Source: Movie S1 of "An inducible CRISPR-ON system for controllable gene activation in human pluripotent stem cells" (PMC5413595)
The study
The authors built a human embryonic stem cell line (H9) in which doxycycline switches on dCas9-VPR, a transcription activator that guide RNAs direct to chosen genes. In the iNANOG line the guides target the promoter of the cell's own NANOG gene, a pluripotency regulator. The authors test what raising NANOG does to the cells, including in a human-mouse blastocyst assay in vitro.

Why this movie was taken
It is the live-imaging part of that assay. Doxycycline-induced iNANOG cells, grown in a naive-state medium (2iL/FK), were dissociated and about 10-15 single cells were injected into the cavity of each E3.5 ICR mouse blastocyst. Embryos were cultured in 1:1 KSOM:2iL/FK and filmed once the cavity had re-formed. Green is GFP from the guide-RNA plasmid and marks the human cells; the mouse embryos are unlabelled and seen in grey transmitted light. Several embryos share the single panel. Scale bar 100 µm. Frame interval and total duration are not given; a label at lower right is mostly hidden. It is unclear whether the file is one continuous sequence.

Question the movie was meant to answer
How do the injected human cells behave over time inside the mouse blastocysts, and where are they relative to the embryo's own cells?

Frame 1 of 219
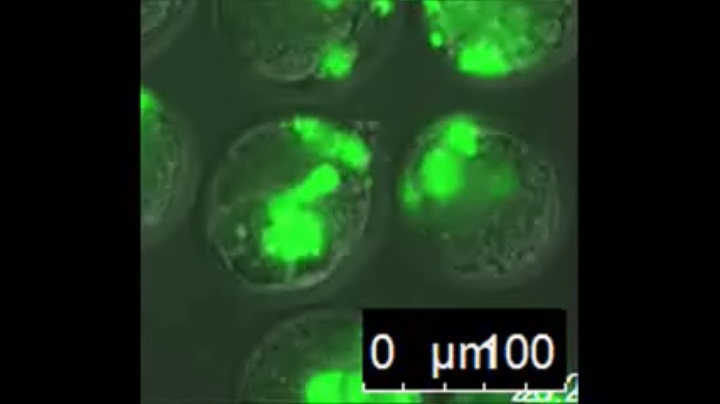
Each mouse blastocyst is a fluid-filled sphere enclosed by trophectoderm, an epithelium sealed by tight junctions that pumps ions inward so that water follows and holds the cavity open. An inner cell mass sits at one pole and normally forms epiblast and primitive endoderm. The guest human cells have been pushed by doxycycline to raise their own NANOG. The assay asks whether they can survive, adhere and mix with the host's cells, since conventional, primed human pluripotent cells quickly die by apoptosis in mouse pre-implantation embryos [PMC6220315]; a mismatch in stage and adhesion may contribute.

The hosts have recovered from injection: the two central embryos have rounded outlines and apparent cavity space. Their GFP-positive human cells are already clustering rather than dispersed. In the left one, a compact mass about 30 µm across continues into a short chain, while a second group lies along the embryo's wall; in the right one, large rounded cells or small clumps sit near the periphery. Cadherin-based adhesion probably holds these groups together. GFP reports the guide-RNA plasmid, not NANOG level or fate, and in this flattened view cells overlying the inner cell mass cannot be told from cells integrated into it.

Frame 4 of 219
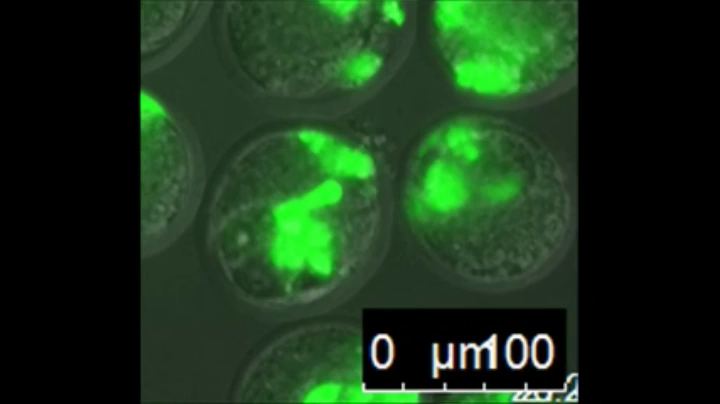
The human cells are remodelling their contacts while staying in groups, with no clear dispersal into host tissue. In the left central embryo, the compact mass becomes lobed and one lobe stands out at its end, while the short chain stays attached and the group along the wall draws into a more continuous band. Cortical actomyosin tension working against cell-cell adhesion could reshape the clusters this way; one cell could also be loosening or dividing, but no division is resolved.

In the right embryo, the upper clump becomes smaller and more irregular, and a faint deeper patch sharpens into an elongated body, perhaps a human cell spreading over host cells. Embryo rotation or a focus change could produce the same appearance, so this is not yet evidence of integration.

The changes arrive together in one step after three nearly identical frames, probably a single acquisition interval, so their speed is unknown. The hosts remain rounded and intact.

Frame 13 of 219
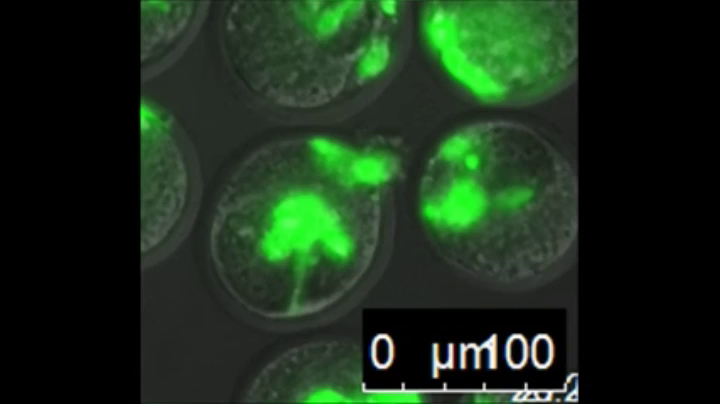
The human cells are pulling into a tighter mass while keeping hold of the host at selected points. In the left central embryo, the arm shortens to a knob, is reduced to a small bead, and is gone from view as the mass becomes a dome with two lobes. The side lobe that had nearly separated again looks continuous with it, so stable dispersal is not shown. Cortical contraction and cadherin adhesion probably drive this compaction.

A GFP-positive strand that bridged a gap of roughly 10 µm at the start now spans about 25 µm from the mass to the opposite wall. Because it already joined the two before the gap opened, it is probably a cell process anchored to trophectoderm and drawn out as the mass pulls back; added protrusion along it cannot be excluded.

The wall group now reaches the embryo's edge beside the debris; cells may be squeezing out through an injection breach, but overlap could mimic this. In the upper-right embryo, human cells form a band along the wall. In the right central embryo, the spindle-shaped body persists and a small round one appears, but sharper focus prevents calling this division or fragmentation.

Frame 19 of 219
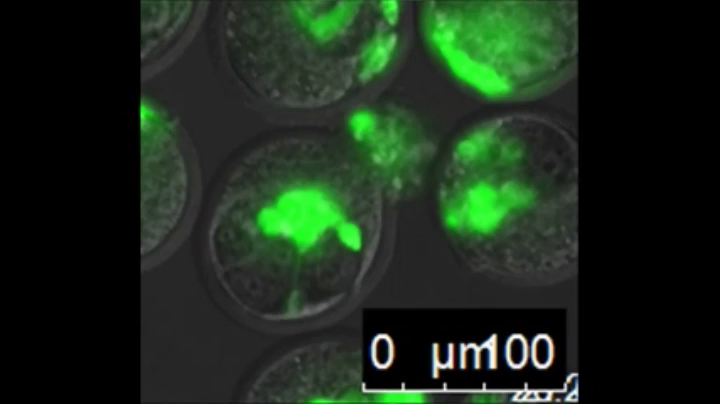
The left central embryo is now pushing material out through its wall, which supports the earlier guess of escape at a breach. In two steps, the wall group breaks into smaller pieces at the edge, then gives way to a granular protrusion roughly 40 µm across, weakly GFP-positive with one bright, rounded human cell on it. What I called debris was probably its leading part. Cavity pressure could be herniating host trophectoderm and human cells through a hole in the zona pellucida, perhaps the injection hole, as in hatching; dying, extruded cells could look similar. The embryo stays rounded, so the cavity has not obviously collapsed. Its right neighbour shifts away, perhaps pushed.

Inside, the main human mass rounds up while its side lobe becomes a distinct body on a narrow neck. The strand thins near the mass but keeps a thicker foot at the wall, as expected of an anchored process under tension. In the right embryo, the spindle-shaped body now abuts the main clump, suggesting gathering, though rotation could also explain it.

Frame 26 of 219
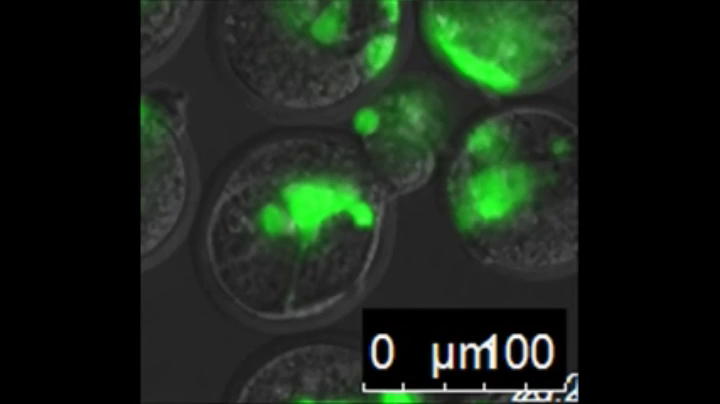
The left central embryo now appears to be herniating living epithelium through its zona pellucida, which favours hatching over simple extrusion of dying cells. A smooth-edged dome emerges between a narrow neck and the granular, GFP-positive tip. It looks filled with cells rather than clear fluid, so cavity pressure is probably pushing trophectoderm, and perhaps inner cell mass, through a hole. That hole may be the injection site, but uninjected mouse blastocysts often hatch through a narrow neck too, commonly beside the inner cell mass [PMC5383253]. The body of the embryo stays round, so the epithelium has probably kept enough of a seal to hold pressure. At the tip, a human patch is bright midway and then hazy, while the round human cell on its flank is hidden and then clear again; alternating focus explains this best. The far-left embryo also shows a small new bump at its edge, perhaps another breach.

Inside, the human mass arches toward the wall beside the neck. Its side lobe broadens its link to the mass and reaches the wall, while a dimmer lobe on the other side looks nearly separate. The strand still joins mass and wall although its foot thins, suggesting weakening anchorage, though focus also shifted. In the right embryo, the human cells look more rounded and gathered, without clear spread into host tissue.

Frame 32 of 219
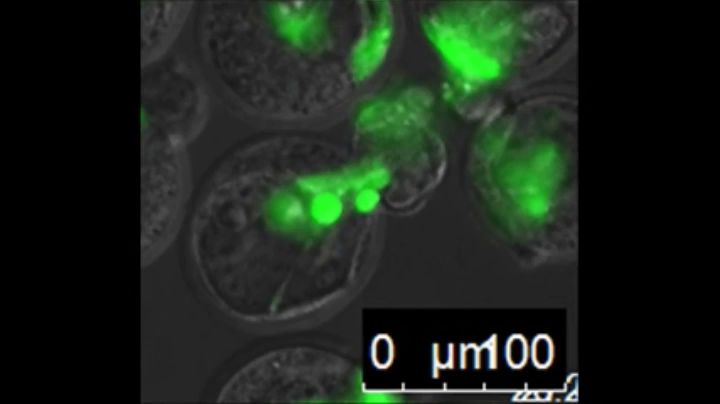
Host tissue is now herniating from several embryos, which strengthens the hatching reading. The far-left embryo's bump grows in two steps into a broad, rounded dome with little GFP, so host epithelium probably fills it. The upper-right embryo loses its round outline and pushes out host-like material, with human cells and GFP-positive granules that may be cell fragments. Cavity pressure acting on holes in the zona would explain this in all of them.

In the left central embryo, the human mass is reorganising: a band about 45 µm long now reaches the neck, while two smooth, rounded cells or clumps, roughly 15 and 11 µm, sit beneath it. Flow or tension through the neck may draw the band outward. Rounding could mean mitosis, weakened adhesion or early death; no division is seen. On the dome, the granular human patch seen midway through the last interval is sharp again and the round cell beside it is hidden, so refocusing explains this exchange better than spreading or breakdown.

The strand loses most of its GFP link to the mass, but transmitted light still follows it about 20 µm from its foot toward the larger rounded body. It has thinned or left the fluorescence focus, and failure is not shown.

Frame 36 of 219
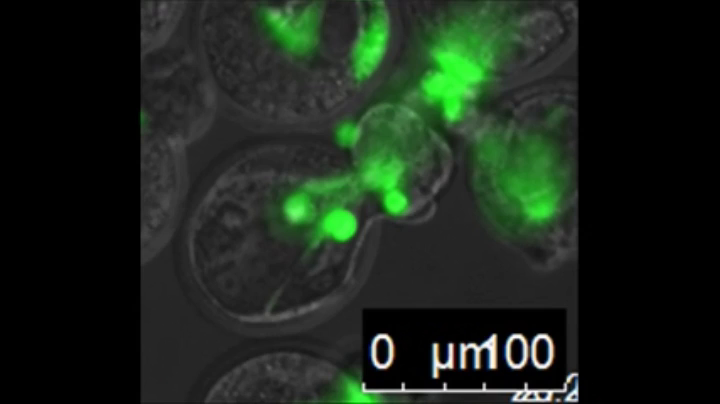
The left central embryo is carrying human cells out through the breach along with its herniating tissue, as hatching through a narrow hole would do. In one step after no visible change, the front of the human band passes into the base of the dome, and the smaller rounded cell or clump moves about 15 µm, from inside the neck to just beyond it. The larger one shifts about 12 µm relative to the host, but obliquely, toward the wall beside the neck. The band and smaller cell are probably displaced outward by cavity pressure, or dragged with attached epithelium; the larger cell shares only part of that motion, so one common flow does not explain everything. The dome has become a single rounded outgrowth with a smooth, curved wall and a granular, cell-filled interior. Its granular patch is gone from view, and the rounded human cell again shows outside it.

The strand's foot persists, and a tapered process beneath the larger rounded body points toward it, which supports a continuing link even though most of its GFP is dim.

In the upper-right embryo, human cells emerge as a lobed cluster, still cohesive. Exit, not mixing into host tissue, is the clearer behaviour here.

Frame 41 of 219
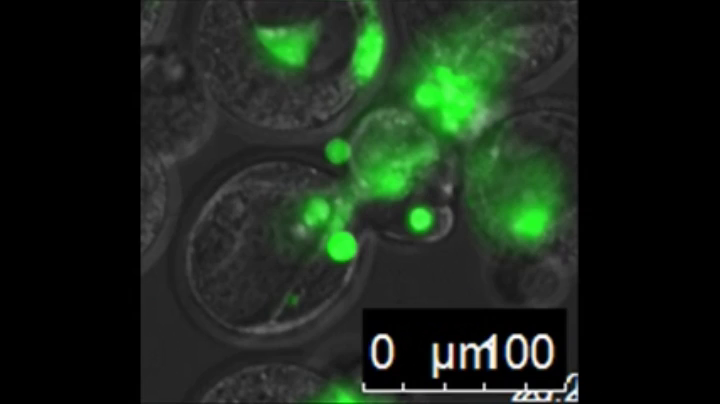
The left central embryo continues to deliver human cells through its breach, but they no longer move as one group. Across two steps, the smaller rounded cell comes away from the band and ends about 15 µm farther out, in a clear pocket bounded by a thin wall. It has probably lost adhesion and been carried by fluid; its smooth, round shape fits detachment but does not show whether it is alive. The larger one stays inside, against the wall beside the neck. The band shortens within the host while GFP spreads across the dome, as continued passage of cohesive cells would look, though focus also changes.

The strand is now clear in transmitted light from near the larger cell to its foot, so it still bridges the cavity, then carries a bright bead. Beading may mean it is thinning or breaking up.

In the neighbouring host with a visible cavity, a human wedge remains between cavity and granular tissue, its free edge straighter. That fits a cohesive group under surface tension; contact is evident, mixing is not.

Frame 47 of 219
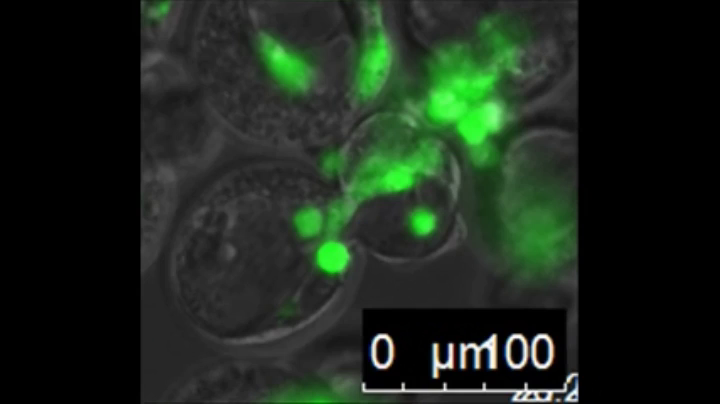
The left central embryo is inflating its herniated part into a single fluid-filled vesicle, so what I called a separate pocket is better read as part of the same outgrowth. In two steps, its thin wall rounds out and joins the dome's outline, about 70 µm long, while the main body stays full-sized. That favours continued ion and water pumping by living trophectoderm over simple transfer of cavity fluid.

The human cells form a continuous band from the neck into the vesicle, against the fluid space, probably held by adhesion to one another and to host epithelium. The detached cell barely moves, so outflow has probably slowed; the larger one stays inside the neck. The strand and its bead fade, perhaps through focus.

The neighbouring host's human wedge bulges, then becomes an elongated body, so its straight edge was transient. In the upper-right embryo, the emerging human cluster resolves into rounded lobes, still cohesive. The right embryo lies farther away, perhaps displaced by the expansion; its blurred human mass cannot show dispersal.

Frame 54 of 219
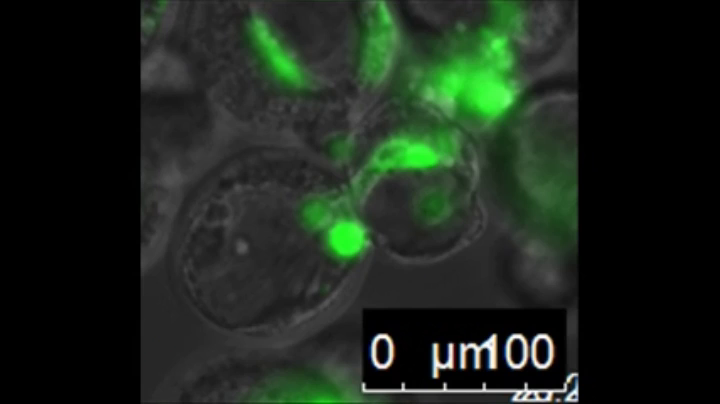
The human cells are settling as cohesive sheets against the fluid spaces rather than dispersing into host tissue. In the left central embryo's vesicle, the band first fills out into a broad, sloping mass tied to the host by a narrow stalk through the neck, then, in a second step, appears as a slim arch with a bright core bordering the cavity. Adhesion combined with fluid pressure could flatten the group, but the focal plane shifts too: the detached cell turns dim and ring-like, so its fading is not evidence of death.

The vesicle wall is briefly notched beside the human mass, then looks rounded again. It barely enlarges, so inflation has slowed while pressure is probably maintained. The larger rounded cell stays inside, now close against the neck.

In the neighbouring host, the human body thins from about 15 to 9 µm while keeping its length along the cavity, as spreading cells would, although rotation could mimic this. The upper-right cluster's lobes merge through compaction or blur. Mixing remains unproven.

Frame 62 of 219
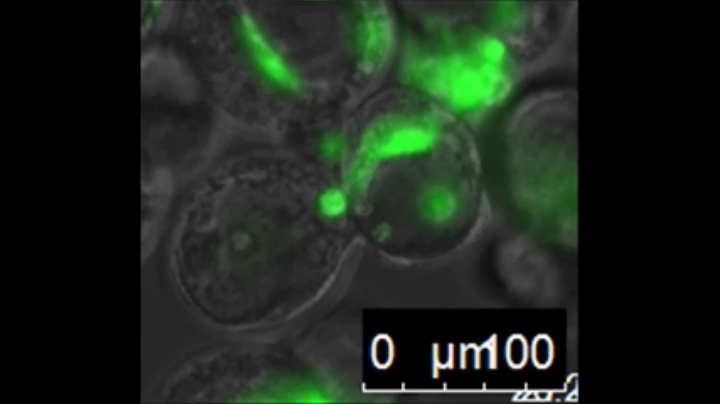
The left central embryo's vesicle keeps its pressure and becomes rounder: its outer wall loses the last notch and the clear cavity widens slightly, as expected if herniated trophectoderm is still pumping. The host body shows more granular cell surface than cavity, which could mean fluid is shifting outward or only that focus changed.

The larger rounded human cell edges into the neck and then disappears in one step. At that same step, a faint granular body about 9 µm across appears just inside the vesicle; it could be the remains of a lysed cell. The larger cell may instead have moved out of focus, so death is not established. Its dimmer neighbour first stays put, then brightens and advances about 9 µm toward the neck, into the space just vacated. The detached cell brightens and dims without moving, so it has probably kept its cytoplasmic GFP.

The human mass broadens, then narrows again, while its stalk looks thicker. The slim arch I described as flattening was therefore probably partly an optical slice. The group remains cohesive, and mixing with host tissue is still not visible.

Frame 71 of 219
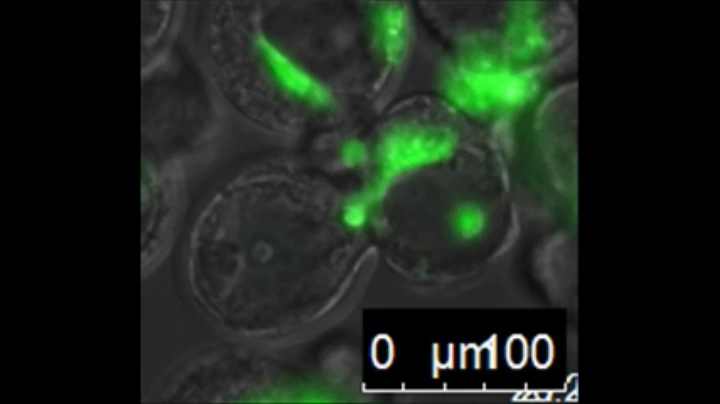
The left central embryo is still hatching under pressure, with its human cells strung through the opening. Its zona pellucida now shows as a thick layer ending bluntly beside the neck, with the vesicle bulging beyond it, which supports herniation through a hole. The outer wall turns angular, then rounds again and sits about 5 µm farther from the host, suggesting slow inflation, although focus changes too.

The human mass looks broader and granular, and its stalk now runs into the bright, rounded cell at the neck. They may have been in contact all along, with refocusing revealing the link. The detached cell dims, then brightens, so it remains intact enough to hold GFP.

The small granular body shifts about 14 µm along the vesicle and fades at its wall, more like a drifting fragment than a migrating cell. In the neighbouring host, the elongated human body keeps its shape beside the cavity; mixing is still not visible.

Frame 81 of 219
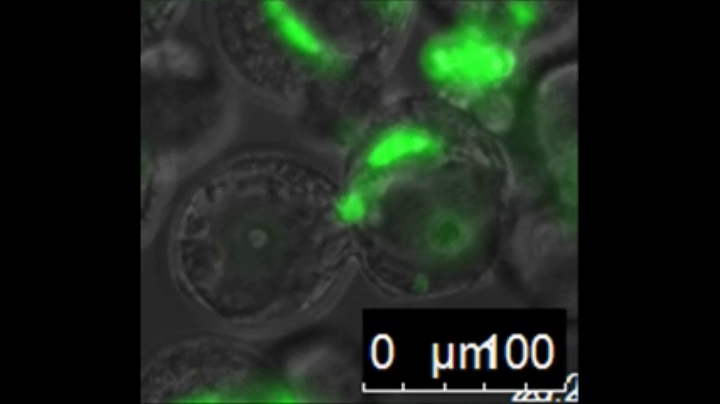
The left central embryo is still inflating its herniated vesicle, which supports continued fluid pumping by living trophectoderm. Over three steps, host plus vesicle lengthens from about 158 to 167 µm. The vesicle's far wall holds its place while the host body is displaced, so expansion may be pushing the two apart.

The bright human cell at the neck, earlier inside the host, now sits level with the zona's edge. It has advanced only about 5 µm relative to the host, still linked to the main mass by a dimmer stalk. The mass narrows to a compact crescent along the cavity, but the detached cell becomes a dim ring at the same time, as at frame 54, so focus explains much of this. The small granular body remains at the vesicle wall; its earlier fading was probably focus too.

The neighbouring host with the elongated human band is herniating as well: a granular, GFP-negative body about 30 µm across bulges out beside the blunt end of its zona. Its human band stays inside. The upper-right human cluster changes from ragged to a smooth oval about 40 µm long, fitting compaction, rotation or refocusing. The human groups stay cohesive, without visible mixing.

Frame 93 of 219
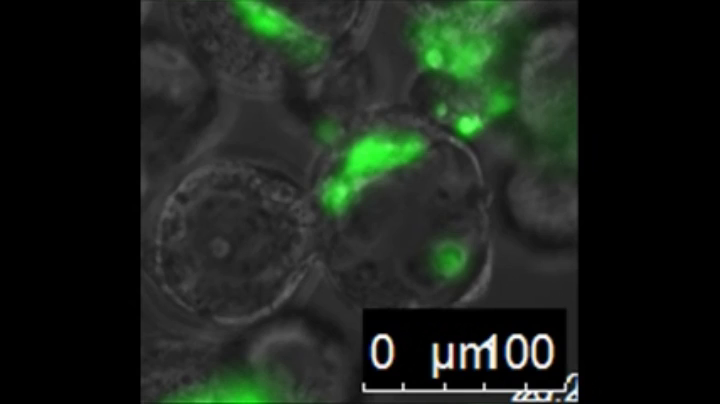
The left central embryo is now passing from its original body into the herniated vesicle, as hatching through a hole would do. The vesicle widens along the host axis from about 80 to 88 µm while the host body narrows by a similar amount, so total length barely changes. Fluid and epithelium are probably shifting outward, a change from the overall growth seen earlier, though refocusing affects both outlines.

The human cell at the neck has moved about 8 µm farther out relative to the host and now lies past the zona's edge. By mid-interval it and the main mass form one thick wedge against the vesicle wall, then the cell shows again as a lobe. The detached cell ends nearer the far wall, more consistent with vesicle expansion than with crawling.

The rounded human cell outside the vesicle, seen beside its wall on and off since frame 36, sharpens and then blurs without leaving its place, so it has probably kept its GFP outside the embryo. The upper-right cluster breaks into lobes and bright granules, so its smooth oval was not lasting compaction; loosening or cell death could explain this. Mixing is still not visible.

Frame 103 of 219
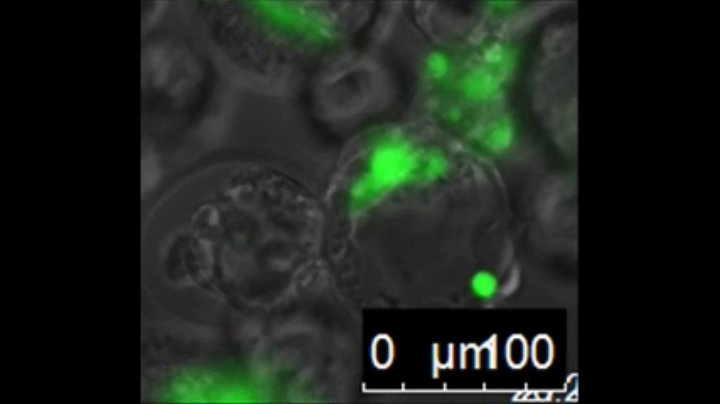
The left central embryo is drawing out of its zona pellucida and into the herniated vesicle, the clearest evidence yet for hatching through a breach. Over three steps the part left behind pulls away from the zona, which stays in place as a rounded, partly empty shell. That part shrinks and crumples into rounded, granular cells, and a dark cell or cell cluster bulges from its outer side into the freed space. The vesicle stays inflated, about 90 µm wide, so its trophectoderm seal has probably held. Fluid probably drained through the neck into it, although contraction or local leakage could also have emptied the old half.

The human mass shifts with the vesicle wall, and its neck-side lobe merges into one cohesive wedge facing the cavity. The detached cell changes from a dim ring to a bright, smooth sphere; refocusing explains this better than new GFP, and its viability remains unknown. The upper-right human cluster separates into rounded lobes now abutting the vesicle, so loosening is more likely than lasting compaction. Mixing with host tissue is still not visible.

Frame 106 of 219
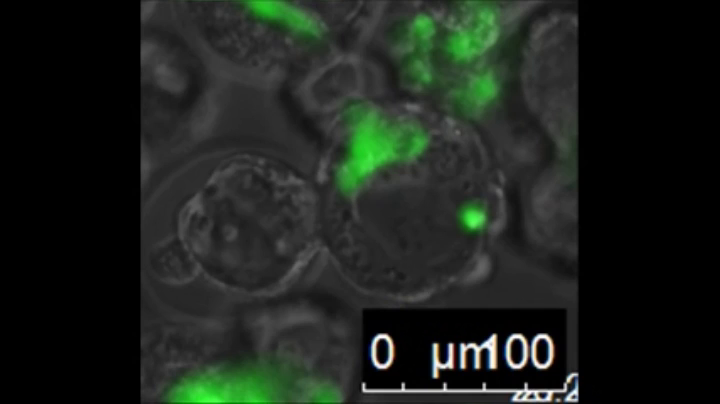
The left central embryo is now a figure-of-eight of two rounded, epithelium-bounded parts joined at the breach. In one step, the crumpled part inside the zona becomes a smooth sphere about 68 µm across, while the vesicle stays about 90-95 µm wide. Because the inner part was already about 65 µm wide, its wall has mostly smoothed rather than refilled; restored tension in a resealed epithelium, a little fluid entry or refocusing could all do this. Emptying has therefore paused in this step. The cell or cluster beside it remains outside the epithelium, in the space under the zona.

The human mass broadens into a lobed wedge reaching the vesicle's outer wall. GFP-negative, granular host tissue lies beside it and along the cavity, possibly inner cell mass, so contact is clear but mixing is not. The bright sphere in the cavity now lies about 25 µm along the wall from its last place, relative to the vesicle, while the thickened piece of wall it had sat beside stays behind. If it is the same detached cell, it is free in the fluid rather than attached there; a different cell coming into focus is also possible.

The upper-right human lobes no longer abut the vesicle, so that contact was temporary or mere overlap.

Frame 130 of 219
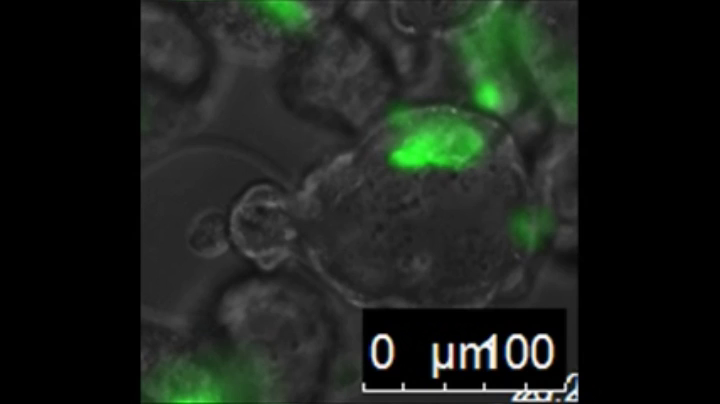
The left central embryo is now hatching most of its body through the breach after the brief pause. The part still inside the zona shrinks progressively from about 68 to 37 µm across, leaving an almost empty shell, while the vesicle lengthens from about 91 to 114 µm. If both are roughly round in depth, the gain can account for the loss, so fluid and epithelium are probably passing through the neck, with continued trophectoderm pumping perhaps helping. The small cell cluster under the zona follows the retreating tissue, so it is probably still attached. A faint GFP-positive body about 6-8 µm across flickers inside the retained part as it shrinks, probably a human cell fragment caught there.

The human wedge loses its neck-side tail and becomes a compact mass about 45 µm long under the vesicle wall, as cohesion and wall stretching could produce. The sphere at the far wall becomes a dim, broad patch, then a bright sphere about 15 µm wide, and repeats this cycle, so defocus explains the patch better than spreading. The right neighbour now presses against and partly overlaps this wall, so the sphere's owner is less certain. Another rounded human cell from the upper-right cluster meets the vesicle's outside. The main mass remains cohesive, without visible mixing into host tissue.

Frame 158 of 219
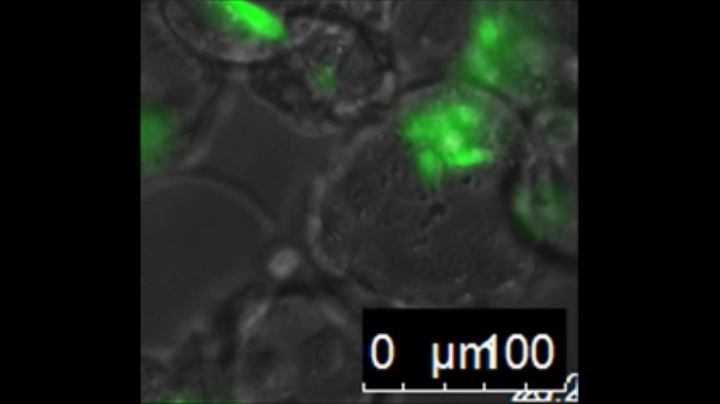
The left central embryo completes its hatching here: early in the interval its last part leaves through the breach, the neck disappears, and the zona is left as an empty shell. The freed blastocyst is first an ovoid about 140 µm long, then rounds up to roughly 110 µm in both directions. With the zona no longer squeezing it, cavity pressure and trophectoderm tension would favour a sphere; if it is round in depth, little fluid was lost. The small GFP-negative cluster is drawn to the breach, then stays there as a rounded body separated by a gap, so any attachment inferred earlier probably failed.

The human mass broadens, and a lobe or cell about 15 µm across bulges into the cavity, nearly separates and becomes two-lobed, before the group looks continuous again. Contact remodelling or rolling could explain this; division is not resolved. The sphere at the far wall is bright, then blurs to a dim patch that by the end lies within the overlapping outline of the right neighbour. It may be that embryo's human cell seen through the overlap. Mixing is still not visible.

The neighbouring host's outgrowth enlarges from about 45 to 70 µm. Its human wedge stays in the part left behind, with only a small, faint GFP-positive patch in the outgrowth, so herniation does not always carry most human cells along.

